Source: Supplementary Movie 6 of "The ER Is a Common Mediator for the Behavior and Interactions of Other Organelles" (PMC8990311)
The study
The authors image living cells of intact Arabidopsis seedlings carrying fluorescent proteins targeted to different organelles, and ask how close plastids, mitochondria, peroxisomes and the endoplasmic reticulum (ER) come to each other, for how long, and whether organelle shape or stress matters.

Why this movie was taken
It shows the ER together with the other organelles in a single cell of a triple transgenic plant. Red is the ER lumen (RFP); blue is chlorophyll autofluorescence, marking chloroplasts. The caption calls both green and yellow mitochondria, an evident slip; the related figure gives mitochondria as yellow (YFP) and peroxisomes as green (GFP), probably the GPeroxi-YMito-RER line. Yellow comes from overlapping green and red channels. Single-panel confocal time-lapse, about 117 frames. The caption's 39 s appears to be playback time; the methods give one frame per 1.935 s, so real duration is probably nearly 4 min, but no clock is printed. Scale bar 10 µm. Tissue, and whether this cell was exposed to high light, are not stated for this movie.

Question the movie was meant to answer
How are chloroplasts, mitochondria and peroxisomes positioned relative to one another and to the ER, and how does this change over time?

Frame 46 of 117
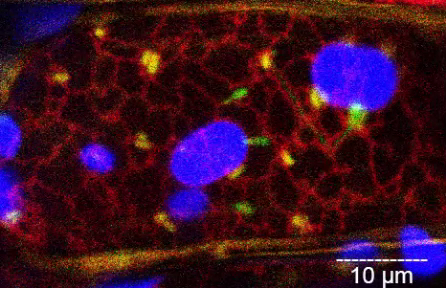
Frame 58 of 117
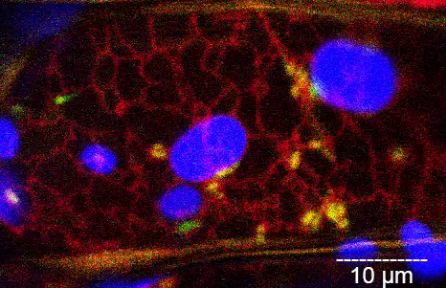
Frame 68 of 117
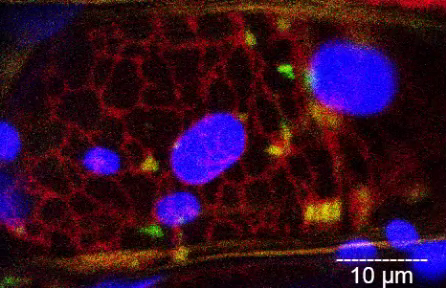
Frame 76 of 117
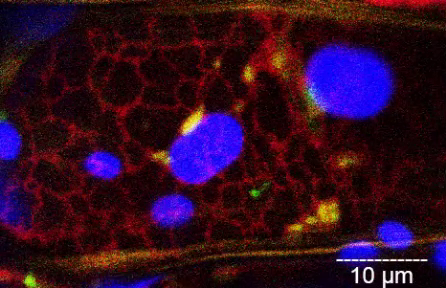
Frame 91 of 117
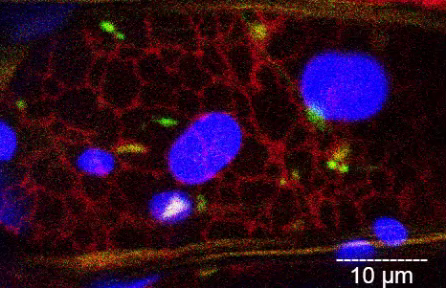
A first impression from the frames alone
The faint GFP thread marks a route that mitochondria later use. Frames show the thread on a line from the upper cell edge toward the resident peroxisome at 40-57, and mitochondria on or beside that line at 54-60. A thread is seen again along the far side of the long polygon at 90-97, with mitochondria on that side at 97-103. Thread before traffic occurs twice. Known work describes peroxules along ER; an alternative is a bundle or cytoplasmic strand carrying faint GFP or YFP, or a peroxule following an unseen stromule, since chlorophyll does not mark stroma. Inference: the thread reports a shared track, perhaps laid before organelle flow. Two cases could be coincidence.

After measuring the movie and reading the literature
Long peroxisome thread does not pre-mark mitochondrial route
In one plant cell, a thin green thread, probably a long extension of one peroxisome, swept among strands of the endoplasmic reticulum, but mitochondria were on its line before it as well as after it, so nothing shows that it marks a path they use later.

This rests on one thread in one cell, and two tests it needs, a peroxisomal membrane label and an actin label, cannot be run. A third, the thread's own colour, did not settle its identity: 10 of 18 traces have a mitochondrial red/green excess and 7 of 18 are too green for that. Red from the ER beneath pushes the ratio up, so colour is inconclusive.

The thread itself is real. In 18 of 18 traced frames it is greener than its flanks, and it is about three times greener than ER of equal red. It runs from the body on the largest chloroplast to the upper cell edge, and that body is close to peroxisome colour. A peroxule, the known tubular extension of a peroxisome, is the likeliest reading. Its traced length is 11-18 µm at frames 40-56.

The two cases claimed are not independent. A thread from the same body is visible from frame 1, first downward, then into a mitochondrial cluster, then round an ER polygon, before reaching the upper edge after frame 40; it points up-left again from about frame 80. Continuity across frames 68-78 is inferred. It lies on ER at 44-56, less clearly at 84-94, and no more than chance in 5 of 18 traces.

If it foretold traffic, mitochondria should become commoner on its line. On route A occupancy is 0.063 before, 0.062 during and 0.066 after. On route B it falls from 0.087 to 0.023, but the thread was already present in part of that 'before', and the chloroplast later covers part of the line, so B is weak evidence. Pooled, occupancy is about 0.095 before and 0.04 after, with a partial return to 0.062 by 21-30 frames. Mitochondria stood on upper route A at frames 20-30, when the thread pointed elsewhere. Against my reading, route A is busier than the median of all ER controls, though not of those in its half of the cell. One mitochondrion does move about 3 µm along the thread at 96-98, within 0.5 µm; the thread was still there, so this is shared use, not succession.

Figure 3E, from this movie, does not mark the thread. The paper already describes peroxules and ER-enmeshed organelles. The nearest opened paper, PMC4740372, reports peroxules moving with ER and mitochondria clustering on or streaming past them. None of 5 other movies shows the sequence, and none is a proper test.

What remains new is one long, persistent thread. Its cause, and any role as a track, are untested.

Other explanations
1. Thread marks or lays a track used later (first reader). For: 1 mitochondrion moves about 3 µm along the thread (frames 96-98); on route A occupancy after the thread (0.066) exceeds the all-cell control median (0.022), with 20% of all controls as high. Against: no rise over its own 'before' value, ordinary for that half of the cell (56% of 91 controls as high), pooled lag values fall. About 7%.
2. Shared ER or cytoplasmic lane used independently by both. For: ER coincidence at 44-56; mitochondria before, during and after; route B 'before' was busier than most lanes (5% of all controls, 13% of same-half controls as high). Against: ER coincidence absent in 5 of 18 traces; route A no busier than neighbours. About 55% as the reason for the overlaps; the rest chance.
3. Mitochondrial matrixule (YFP). For: 10 of 18 traces have a mitochondrial red/green excess. Against: that red includes ER; 7 of 18 are too green; it enters the green body. About 13%.
4. Stromule or other strand carrying green label. No stromal marker; a guiding stromule below cannot be excluded. About 5%.
5. Cytoplasmic strand with unimported GFP. Thread bends round an ER polygon and stays on one body. About 5%.
6. ER bleed-through: equal-red ER is three times dimmer in green. Below 2%.

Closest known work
Nearest opened: PMC4740372 (Jaipargas 2016; passages). Same: Arabidopsis peroxules, movement and extension in tandem with ER tubules, mitochondria clustering on some and streaming past others. Different: high-light induced, peroxules as platforms, no thread-before-traffic test; gives 3-8 µm for elongated peroxisomes. Left as new: only this single thread's length (11-18 µm) and persistence.
PMC13012880 (Koenig 2026; passages): tracks peroxisomes and mitochondria together and their actin proximity; passages seen do not treat peroxules as tracks.
Not opened, abstract only: PMC8154099 (peroxule review), PMC10726010 (plastid extensions and ER). Sinclair 2009 (peroxules and ER) was not found in the open set; known here only as cited in the papers above.

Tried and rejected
Bleed-through as cause: rejected. Colour test of GFP versus YFP: inconclusive, median on the mitochondrial side. Kymographs and occupancy on two routes with 300 ER control paths each: no rise after the thread. Lag curve over 18 traces: falls, though it rises again to 0.062 at 21-30 frames after. Thread tip following a mitochondrion: one lies near the end at 46-48 (0.7-1.8 µm) and 92 (2.4 µm), but the thread passes beyond it by 50-52 and 94-97.
Limits: overlapping frames are not independent; one cell; stationary paths while ER and chloroplast drift; route B has no thread-free 'before'; the lower part of route A was shared with the thread before frame 38; the flawed frame-54 trace is among the five behind route A; the mitochondrial mask includes small thread fragments, which inflates 'during'; trace ends were set by hand.

